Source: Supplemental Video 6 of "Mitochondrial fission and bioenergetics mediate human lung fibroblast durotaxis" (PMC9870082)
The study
The authors grow primary human lung fibroblasts from donor lungs on collagen-containing polyacrylamide gels whose stiffness rises along one axis, and test how mitochondrial division and energy production relate to migration along that gradient (durotaxis).

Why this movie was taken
It is one of four movies (4 to 7) tracking single fibroblasts on gradient gels in experiments with 2-deoxyglucose (a glycolysis inhibitor) or oligomycin A (an ATP synthase inhibitor), with or without drug. The caption gives only the number. From the order, it probably belongs to the oligomycin A pair, but whether this cell is treated or an untreated control is unsure. Single panel, grey-scale transmitted light, apparently phase contrast; no fluorescent marker. The frames do not label the stiffer side. The white bar is a scale bar with no printed length. No clock is printed; the paper describes 24 h time-lapse for this type of single-cell assay, but the frame interval is not given.

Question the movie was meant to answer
How does a single fibroblast move and change shape on the stiffness gradient in this condition, how far and in which direction?

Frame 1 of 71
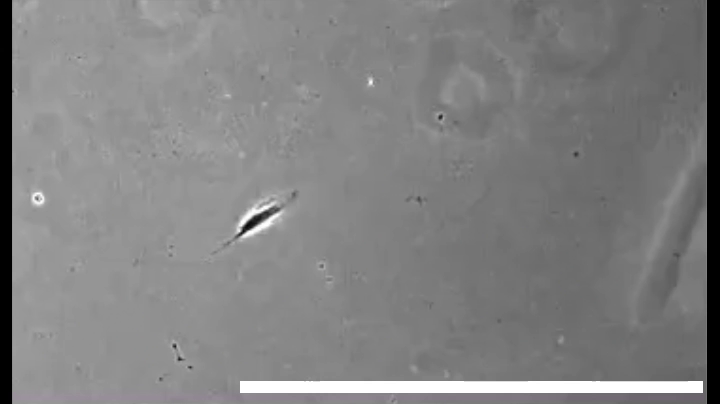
A primary lung fibroblast crawls by coupling actin to the collagen-coated gel: actin polymerisation pushes out a protrusion, integrin adhesions grip the collagen, and myosin II pulls against those adhesions to draw the body forward and peel off the rear. Durotaxis adds a bias, because adhesions on stiffer gel bear more load and tend to mature, so protrusions there are more likely to win. Actin turnover, myosin cycling and adhesion remodelling all use ATP, which glycolysis and mitochondrial ATP synthase supply. The experiment asks how far migration up the gradient depends on these sources; this movie probably concerns oligomycin A, which blocks ATP synthase, but this cell could be an untreated control.

The fibroblast is attached and already has a long axis, with no other clearly defined cell touching it, so contact guidance from neighbours is unlikely. Its body is narrow and thick, shown by the dense centre and strong phase halo, and it tapers into a long thin process at one end and a shorter one with a small knob at the other. No broad lamellipodium is evident, so it is probably only modestly spread. Either process could be a leading protrusion or a retracting tail; a single frame cannot settle polarity, and the stiffer side is unmarked.

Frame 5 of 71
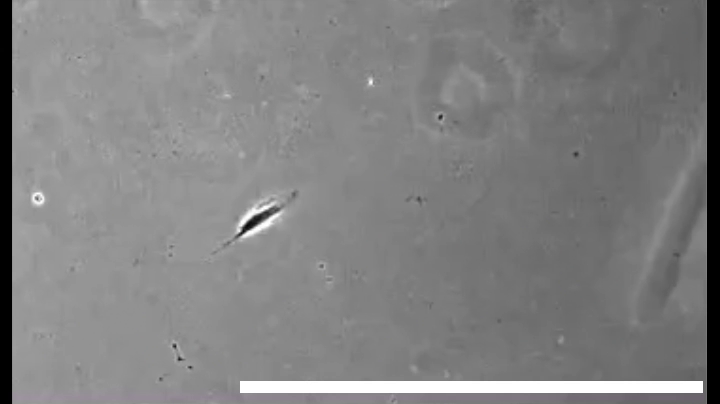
The fibroblast shows no change over this interval, but this is not yet evidence that it paused. The body, the long thin process and the shorter knobbed process keep their shape and place, and even the fine grain of the picture is the same from frame to frame, so these frames are almost certainly one exposure shown several times. No biological time need have passed between them.

Whether adhesions at the two ends are holding against a balanced myosin pull, or one end is already winning, therefore cannot be read from this stretch. Nor does the stillness point to oligomycin A, since a cell with its ATP synthase working would look identical in a repeated picture. Polarity and any bias along the gradient remain undecided, and the next real change in shape will be the first test of which end is the front.

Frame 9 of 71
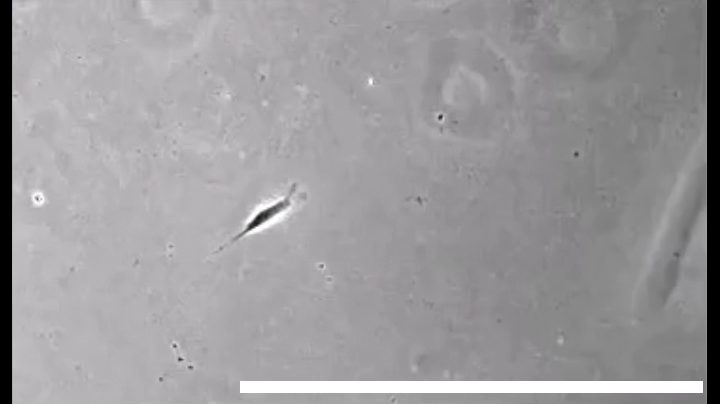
The fibroblast is starting to favour its short, knobbed end. That end has remodelled into a small fork, with a thin process angled off the long axis and a fainter tip beside it, and the dense body has shifted the same way by roughly 7% of the cell's length. Actin polymerisation is probably driving the new branches as they test separate grips on the collagen, while myosin II pulls the cell body toward them. A thin rim that ran along one flank in the first frame is gone, so membrane there was probably transient too.

The long process stays extended, with its tip almost where it was, so its adhesions have mostly held; it now looks more like a trailing tail. It carries a compact dark bead that was not at this place before, perhaps cytoplasm gathering as the process thins. The fork could instead be a partly retracting edge leaving a branch behind, so polarity is still provisional.

The change comes in a single step because the movie jumps to a new exposure here. The cell can reshape and shift its body, which does not reveal whether ATP synthase is blocked.

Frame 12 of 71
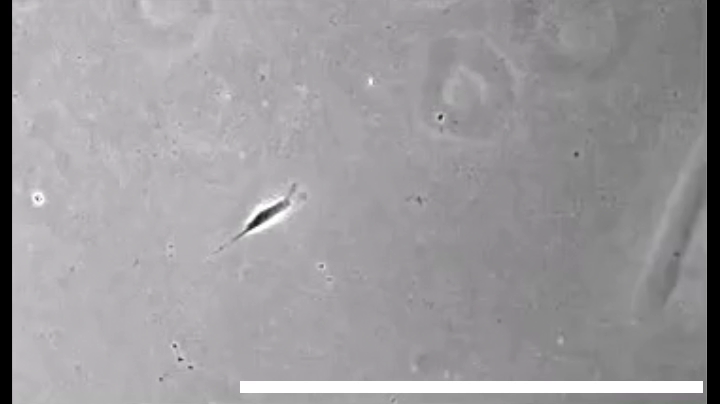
The fibroblast shows no visible change: the fork at its short end, the dense body and the long process all keep their shape and their place relative to fixed marks on the gel. The body's small shift toward the fork has neither continued nor reversed, so the fork cannot yet be told apart as an advancing front or the remnant of a retracting edge.

These frames again look like repeats of one exposure, so the stillness says little about whether adhesions are holding against myosin pull, and nothing about whether ATP synthase is blocked. The next real change to watch for is whether one branch of the fork thickens and draws the body along, or whether the long process lets go.

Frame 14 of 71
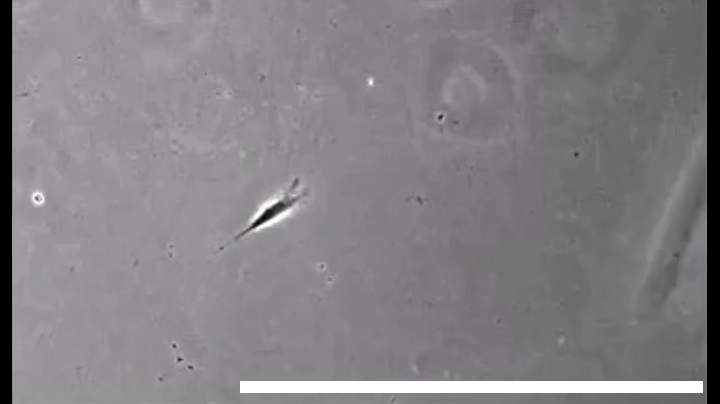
The fibroblast is now advancing at its forked end, which makes that end the likely front. Both branches have become more distinct: the angled one is thicker, the once faint second tip is now a clear prong, and both reach slightly farther over the gel. The dense body has followed by a small step in the same direction relative to fixed specks. This favours protrusion over the earlier alternative of a retracting edge leaving a branch behind. Actin polymerisation is probably extending both prongs, with new adhesions giving myosin II something to pull against.

The long process has barely moved at its tip, so its rear adhesions still hold, and it is being drawn out as the body leaves it. Forward movement will stay limited until they release. The two prongs have not resolved into one winner. With the stiffer side unmarked, this is migration with a direction, not yet evidence of durotaxis.

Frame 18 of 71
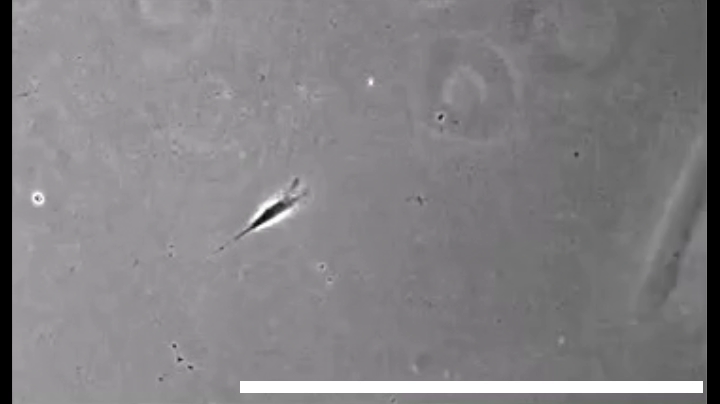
The fibroblast shows no visible change: both prongs, the dense body and the thin tail keep their shape and their place relative to fixed specks on the gel. The advance at the forked end has not continued, but neither prong has withdrawn and the tail tip has not let go.

As before, these frames are probably repeats of one exposure, so this is not evidence of a stalled cell, of rear adhesions resisting myosin pull, or of an ATP shortage. Movement has so far appeared only as small steps between runs of near-identical frames, so the true time points are probably fewer than the frame count, and pauses cannot be timed by counting frames. The forked end remains the likely front, with no winning prong yet.

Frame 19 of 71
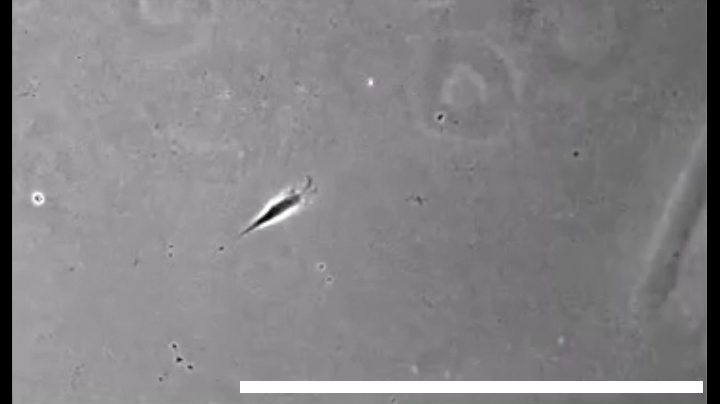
The fibroblast is letting go of its rear, the step its forward movement was waiting for. The thread that had run out past a small dark spot is gone, and the dense part of the tail now ends well short of it and tapers directly into the body. A faint strand still points from the tail end toward the spot, so release looks well advanced but not complete. Rear adhesions have probably given way to myosin II tension, adhesion disassembly or both, letting the stretched process recoil. The spot stays in place on the gel, so it is either debris the tail was lying over or a fragment of cell left behind.

The dense body has moved a small step toward the forked end, where the thick angled prong is replaced by a thinner, hooked process reaching farther forward, with small irregular projections beside it. The front is therefore still remodelling, with no broad lamellipodium. Together these changes strengthen the front-rear assignment. Enough ATP remains for contraction and protrusion, but glycolysis could supply it, so treatment stays undecided, as does direction relative to stiffness.

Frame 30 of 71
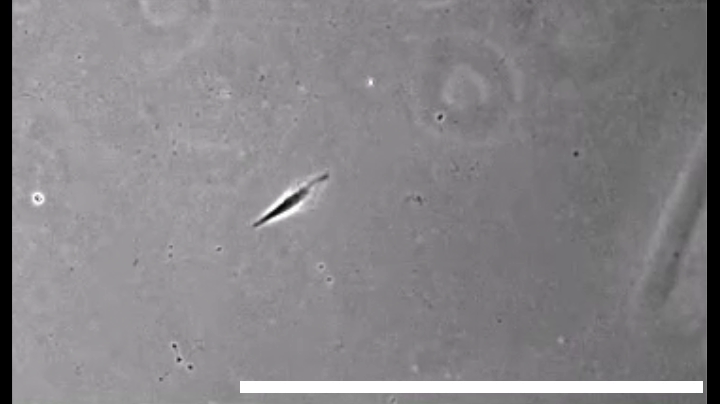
The fibroblast has settled on one leading process and is moving along its own axis. The hooked process and side projections have given way to a single straight process in line with the body, which then lengthens and gains a denser tip. The small loop on one flank shrinks, while a faint granular fringe lies along the opposite flank just behind the process. Actin assembly and adhesion are probably concentrating at the tip, giving myosin II one clear direction of pull.

The body follows in two small steps, and the rear draws in to a blunt end. The faint strand that pointed from the tail toward the dark spot is no longer seen, so release is probably finished here. As the rear pulls in, the spot shifts slightly away from the cell, by about 2% of the cell's original length, while neighbouring specks hold still, as if a tether under tension had let go; that is a guess.

Protrusion, body advance and rear retraction now work together, so this cell's ATP supply suffices for slow crawling. Treatment and stiffness direction remain unknown.

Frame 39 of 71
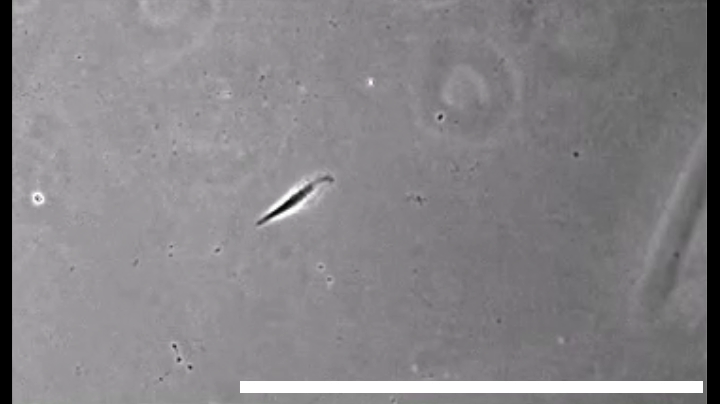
The fibroblast takes one more small step forward, but its leading process no longer runs straight. The process now arches, and its tip hooks toward the flank that carries the faint fringe, ending slightly farther out. The front is probably turning, with actin and new adhesions forming off-axis. A partly slipped tip adhesion could also bend it. This tempers my last note: the cell had one leading process, but its direction was not fixed.

The tapered rear moves forward a little with the body, so the trailing end is no longer firmly anchored, and the body looks slimmer, consistent with continued myosin II pull. The dark spot behind shifts slightly farther from the cell and lengthens roughly along the old tail line. A remnant of the tail or retraction fibre may still be relaxing there, but this is a guess.

The change again comes in one step between near-identical frames, so speed cannot be judged. Neither treatment nor stiffness direction is resolved.

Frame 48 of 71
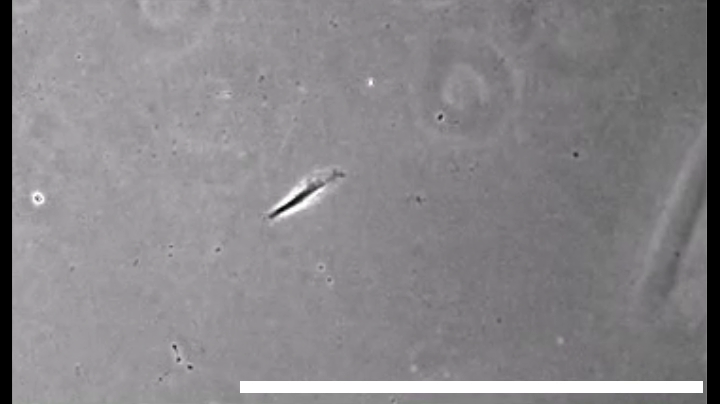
The fibroblast keeps crawling in the same direction, and front and rear are now well coupled. In a first step the leading tip, body and rear all move forward. In a second, the rear comes in again while the tip mostly holds its ground, as expected if front adhesions grip while myosin II pulls the trailing end free. Overall the cell advances by roughly a sixth of its length and ends about as long as it began.

The hooked tip has given way to a small, jagged tip pointing nearly along the axis, so my suggestion that the front was turning does not hold up. Behind it, the flank opposite the earlier fringe becomes pale and irregular; actin is probably pushing out a thin, ruffling sheet there, though membrane folding is possible. A faint speck remains just behind the rear, perhaps adhesion residue or a retraction fibre.

The cell sustains whole-body movement, but this identifies neither its treatment nor a response to stiffness.

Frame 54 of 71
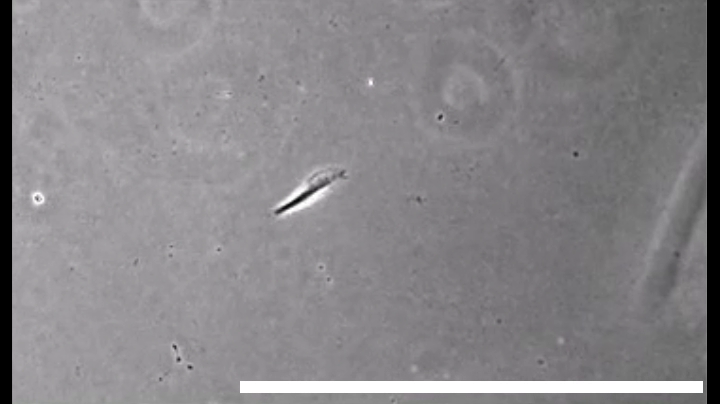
The fibroblast pulls its rear in again while its front mostly holds. In a single step, the tapered rear moves forward and the leading tip gains only a little ground, leaving the cell slightly shorter. Myosin II is probably drawing the trailing end toward front adhesions that keep their grip, the same cycle as before.

The pale flank just behind the tip has become a rounded lobe with a clear rim and granular interior. This favours a thin sheet of cytoplasm, probably pushed out by actin, over a simple membrane fold, although a ruffle lifted off the gel or a bleb remains possible. The tip itself is now slightly forked, so the cell may be testing more than one grip, with no turn yet.

The dark spot behind looks compact again and shifts minutely back toward the cell, which weakens my idea of a relaxing tail remnant; loose debris is as likely. Treatment and stiffness direction stay unresolved.

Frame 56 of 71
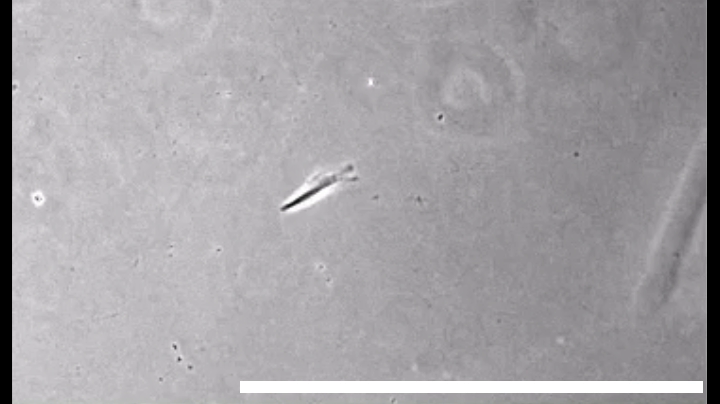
The fibroblast takes another step in the same direction and splits its front in two. The slight fork at the tip has opened into two distinct prongs, a denser one nearly along the axis and a thinner one angled toward the flank opposite the lobe; both reach about equally far. Actin is probably extending both, each testing its own grip on the collagen, as at the earlier fork. Neither has won, so the next heading is open.

The tapered rear comes forward by less than a tenth of the cell's length, about as far as the front gains, so length is kept and rear release stays coupled to protrusion, consistent with continued myosin II pull.

The rounded lobe has lost its clear outer rim toward the tip, but a pale, raised flank with a small loop inside it remains, only slightly narrower than before. The region has therefore changed form without being withdrawn. A thin sheet of cytoplasm that keeps ruffling would fit, while a single short-lived bleb fits less well. The brighter image in this exposure hides detail, so part of the change may be apparent.

Treatment and stiffness direction remain unresolved.

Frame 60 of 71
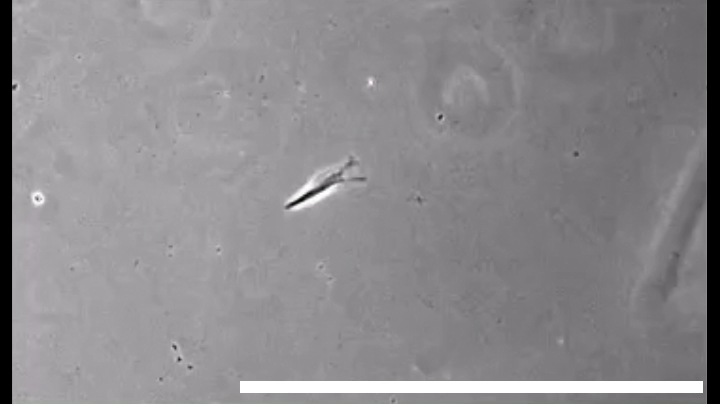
The fibroblast widens its front into an open Y, and the two prongs now pull away from each other on either side of the body axis. The thin one has grown by roughly a tenth of the cell's length into a straight process. The denser one has swung toward the flank that carried the lobe and extended a little, with an irregular tip, so both still reach about equally far along the axis. Actin is probably extending both, and the straightness of the thin prong suggests it is under tension from an adhesion near its tip. The denser prong no longer lies near the axis, so neither branch simply continues the old heading.

The rear comes forward by a small step, less than a tenth of the cell's length, so myosin II still appears to draw the trailing end in while the front is divided. The next heading probably depends on which prong's adhesions hold. The pale flank is smoother in outline but about as wide as before, with a loop-like texture inside, so it persists as a raised or thin margin rather than collapsing as a single bleb would.

Treatment and stiffness direction remain unresolved.

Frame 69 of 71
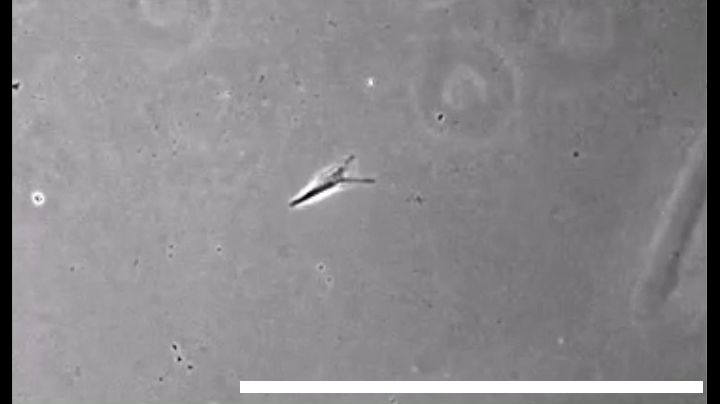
The fibroblast is starting to favour one arm of its Y. In a single step, the thin straight prong lengthens by roughly a tenth of the cell's length and becomes denser, while the opposite prong gains no ground and its irregular tip simplifies to a single blunt point. Actin assembly is probably now stronger in the straight prong, whose tip adhesion seems to hold. The other prong has not withdrawn, so its grip persists and the choice is not final.

The tapered rear moves forward by only about half of what the straight prong gains, so myosin II probably still pulls the trailing end in, while protrusion briefly outpaces it and the cell lengthens on that side. The flank behind the blunt prong stays granular and raised, at about the same width as before, consistent with a lasting thin margin that keeps ruffling. A faint pale area between the prongs could be a thin membrane web, but phase halo could look the same.

If the straight prong wins, the cell will turn off its old axis. Treatment and stiffness direction remain unresolved.

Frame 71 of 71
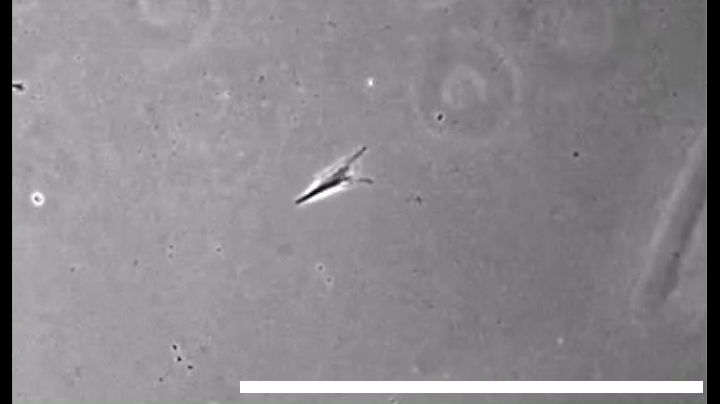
The fibroblast reverses its choice of arm. In a single step, the blunt prong grows by roughly a sixth of the cell's length into a straight, tapered process, while the prong that had been winning becomes thin, faint and bent. This overturns my last note: that prong's lead was brief, and the sharp turn I anticipated is now less likely, since the new leader lies closer to the body axis. Actin assembly has probably shifted to the new leader. The weakened prong's tip has barely moved, so its adhesion probably still holds while cytoplasm drains out and tension slackens.

The rear again moves forward by less than a tenth of the cell's length, consistent with continued myosin II pull. A pale area persists between the prongs, still either a thin web or halo.

The movie ends with the cell still crawling in small steps on one general heading, its front repeatedly splitting and reselecting. Without a marked gradient or treatment, this shows persistent migration, but not durotaxis or its dependence on ATP synthase.

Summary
A lung fibroblast crawls by extending actin-rich processes, gripping collagen through integrins and drawing its body and rear forward with myosin II; those molecular roles are inferred here. Up to frame 14, the cell chose its short, knobbed end as front, forking it while the tip of the long tail held. At frame 19 the tail began recoiling, and by frame 30 its rear was blunt and one process led. From frames 39 to 54 the cell advanced with front and rear coupled, while its tip bent, straightened and forked slightly and one flank raised a pale margin that persisted to the end. At frame 56 the front split into two prongs, which opened into a Y by frame 60. The straight prong led at frame 69, the opposite one at frame 71. The cell stayed a narrow spindle without a broad lamellipodium. The 71 frames hold only 14 different exposures, each shown for about five frames, so the jerky look comes from the movie. No clock is printed.

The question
Partly answered. The fibroblast moved persistently toward its originally short, knobbed end. Its dense body advanced at every one of the 13 exposure changes, by about 4 to 8% of its starting length each time, with no pause or reversal; if exposures were evenly spaced, speed was fairly steady. In total it advanced by roughly 70% of its starting length, tail included, about 16% of the unlabelled scale bar. Rear displacement is larger because it includes tail retraction (frames 19 to 30). Shape changed from a long-tailed spindle to a shorter cell with a divided front. Micrometres and absolute speed cannot be given. Among the sister movies, the cell in video 4 also advances, while those in 5 and 7 remodel their arms with little net travel. If 6 and 7 are a pair, this is its mover, but that does not prove it is the untreated cell. With the stiffer side unmarked, one cell shows directional migration, not durotaxis or any effect of oligomycin A.

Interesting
The front repeatedly split and switched leaders (frames 14, 56 to 71), yet the body kept its heading. Competing prongs may sample the gel while the rear stabilises polarity. The switching is clear; the sampling role is a guess. Imaging paxillin and actin with traction forces, on uniform and gradient gels, would test it.

A dark bead appeared on the tail by frame 9, absent from that place in frame 1, and remained behind after retraction through frame 71, shifting slightly while nearby specks held still. The cell may have shed a tail fragment or a migrasome, a vesicle that arises on retraction fibres (PMC11473597). Its appearance within the tail makes this somewhat likelier than debris, but confidence is moderate at best. Membrane, tetraspanin and integrin labelling would distinguish these.

One flank kept remodelling: a rim in frame 1, a small loop around frames 19 to 30, then a pale granular margin from frame 40 to the end, most rounded at frame 51. This suggests sustained ruffling of a thin sheet, with blebbing less likely. The change is fairly sure, its identity not. Membrane and actin imaging, with Arp2/3 or myosin inhibition, could separate them.

